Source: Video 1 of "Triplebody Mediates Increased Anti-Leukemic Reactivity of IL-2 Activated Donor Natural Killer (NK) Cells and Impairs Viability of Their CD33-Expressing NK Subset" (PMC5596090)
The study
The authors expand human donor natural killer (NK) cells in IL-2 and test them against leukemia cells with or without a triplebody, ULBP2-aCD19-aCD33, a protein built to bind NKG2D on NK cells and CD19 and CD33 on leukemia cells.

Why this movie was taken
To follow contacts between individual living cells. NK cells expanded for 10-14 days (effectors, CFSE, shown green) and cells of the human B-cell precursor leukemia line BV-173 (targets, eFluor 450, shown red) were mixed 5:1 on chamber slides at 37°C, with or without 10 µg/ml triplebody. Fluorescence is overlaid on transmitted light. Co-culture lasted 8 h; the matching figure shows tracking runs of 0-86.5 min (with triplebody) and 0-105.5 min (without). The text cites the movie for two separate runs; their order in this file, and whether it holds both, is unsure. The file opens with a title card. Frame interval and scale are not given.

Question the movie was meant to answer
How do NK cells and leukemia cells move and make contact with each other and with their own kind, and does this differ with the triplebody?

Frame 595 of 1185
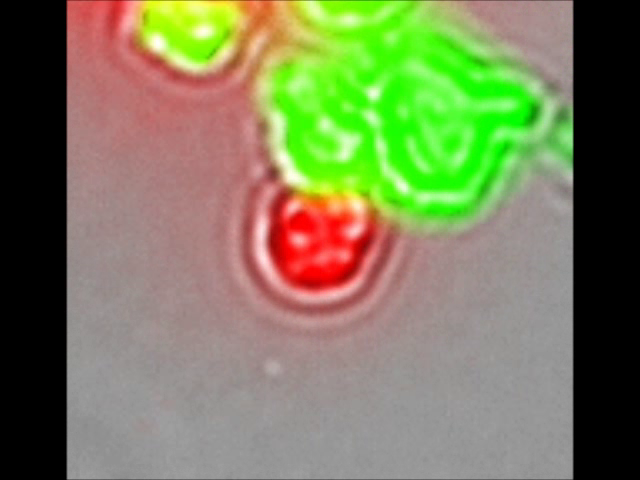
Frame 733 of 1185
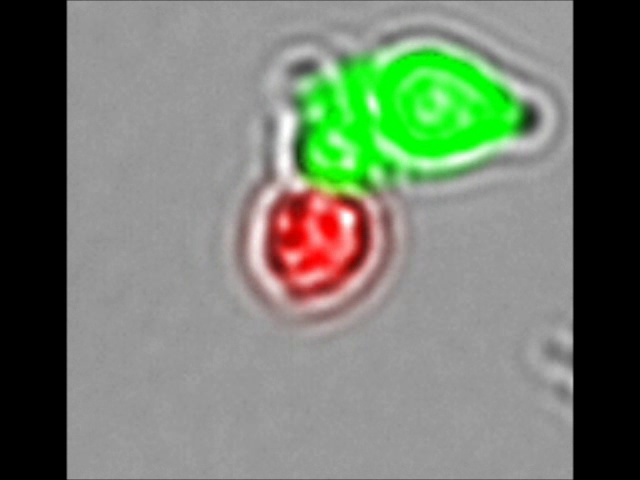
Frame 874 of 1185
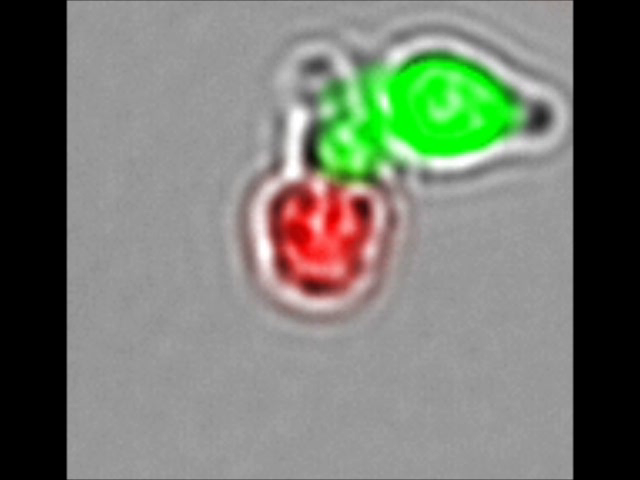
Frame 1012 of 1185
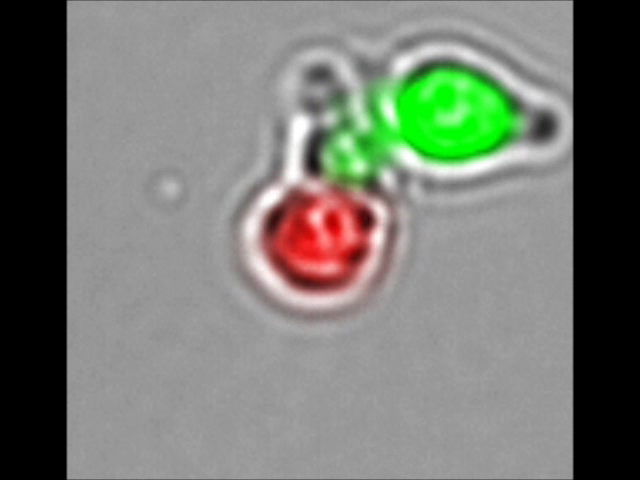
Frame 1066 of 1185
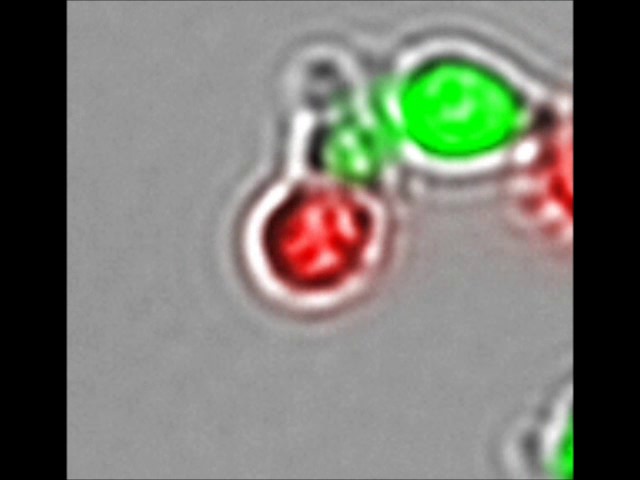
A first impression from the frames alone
The attacking NK cell declines while its leukemia target survives, possibly through NK-on-NK killing. Seen: the first NK cell holds one BV-173 cell for most of the run. After a larger NK cell docks on its flank (587-595), the first cell turns granular, loses CFSE from its knob and then its body, and ends as a dim remnant. The leukemia cell stays rounded and dye-filled. NK cells entering late (1066-1078) are still very bright, so field-wide bleaching alone is a poor explanation, although saturation limits the comparison. Known: NK cells can take up target membrane by trogocytosis, and NK cells dressed with NKG2D ligands can be attacked by other NK cells. Inference: if triplebody is present, the first cell could have picked up ULBP2-bearing triplebody with target membrane and become visible to a sister cell's NKG2D. This would be an unplanned cost of a ligand-based engager. Against it, the knob already looks paler at 524-556, before docking, so decline may have begun independently. The condition in this run is also unknown.

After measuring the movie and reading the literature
A leukemia-bound NK cell fades beside another
In one filmed cluster with the NK-engaging drug, an NK cell holding a leukemia cell fades to a pale remnant while a second NK cell sits against it and the leukemia cell stays intact, but the film cannot show whether the faded cell died or whether its neighbour caused it.

Missing tests first. There is no death dye, no matched movie without triplebody and no unclipped signal, and everything below rests on one cluster in one movie.

The run is the +triplebody one: its cells are those of Fig 5A. Matching panels gives 30 s per distinct image.

The observation holds in that cluster. One NK cell meets a BV-173 cell at 15-17 min. A larger NK cell docks at about 41 min. The first cell's green steps down at 49-51 min in a wide box, falls clearly from 61 to 66 min, and ends as a pale remnant with one faint dot. The larger NK cell loses about 47% of its displayed green and the leukemia cell 20-30% of its red, staying round. Bleaching therefore contributes but does not readily explain the difference.

Cause is a separate matter, and several measurements go against the neighbour. The first cell dimmed by 30-38% before docking, although the target's edge halo changed over those minutes, pointing to a focus shift. Two other pale, granular green objects cross the field at 43-44 and 53.5 min, the first with no NK cell attached in view, so pale NK-like cells arise otherwise. Pale NK cells also appear in the no-triplebody panels of Fig 5B, and about 17% of NK cells are lost without triplebody in bulk. After docking, the larger cell's light covers the first; when it leaves, nearly all remaining green goes within a minute, so the time of any death cannot be read. Two late passing NK cells stay bright, but saturation hides their losses.

The idea that this drug turns NK cells on each other is close to the paper's own message. CD33 appears on about 28% of late-expanded NK cells, triplebody cuts NK viability by up to 31.8% in 4 h without leukemia cells, anti-NKG2D partly prevents it, and NK-NK clusters rise from 31.0% to 92.4%. Drug bound to CD33 on NK cells is enough; membrane transfer is not needed and not tested. Transfer-linked killing is known for a natural NKG2D ligand, and CD33-directed NK fratricide for CAR-NK cells.

What remains is a caption the paper does not give: in its example of improved contacts, the effector fades while its target stays round. I judge death or leakage likely (about 70%), the neighbour as cause possible (about 25%), and the membrane-transfer route unlikely (about 4%).

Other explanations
1. Decline independent of NK2 (spontaneous or activation-linked death, handling damage). For: 30-38% drop before docking; 2 other pale granular green objects, 1 clearly without an attached NK cell; about 17% NK loss without triplebody. Against: focus shift over the same minutes; the larger fall comes after docking. About 45%.
2. Bleaching, focus and display floor only. For: NK2 and target also dim by 47% and 20-30%; display clipped. Against: NK1 falls more in the same frames; 2 of 2 late bright passers remain near saturation, though clipping hides their loss. About 25-30% as the whole cause; certainly contributes.
3. Trogocytosis: NK1 took triplebody with BV-173 membrane and NK2 attacked it. For: reported for the NKG2D ligand Rae-1. Against: no tag; yellow seam is unresolved overlap; drug binds NK CD33 directly and NK loss occurs without leukemia cells. About 4%, within the 25% for NK2.
4. Killing by the leukemia cell: no evidence, under 3%.

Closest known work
Nearest: PMC5596090 (source, opened): same molecule and same cluster (Fig 5A); NKG2D-dependent NK loss in bulk. Left as new: only a description of one engaged NK cell fading while its target stays round. PMC8764454 (opened at passages): CD33-CAR NK cells kill NK cells that upregulated CD33; same antigen, CAR instead of engager. PMC10652537 (opened at passages): review citing NK cells that took up Rae-1 and were killed by other NK cells through NKG2D; natural ligand. PMC8234557 (listing only): daratumumab and CD38 NK fratricide. PMC9313125 (listing only): trogocytosis and fratricide in mesothelin CAR T cells.

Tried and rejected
Equal bleaching as the full cause: not favoured, NK1 falls more than NK2 and target. Late NK1 green as simple round glow of NK2: mirror side falls to 0 beyond about 18 px, NK1 side does not, yet NK1 lost about 95% of box signal within a minute as NK2 left, so part was probably NK2 light or a process. Blue channel as pure transmitted light: rejected. Pre-docking dimming as clean proof of independent death: not accepted. My first draft said NK1's form changes as well; a check shows this only at detachment, so that support is withdrawn. It also quoted only the body ROI plateau to 61 min; the box shows an earlier step at 49-51 min. Fixed ROIs partly miss NK1 in the last images. A check failed on a frame key and was replaced.

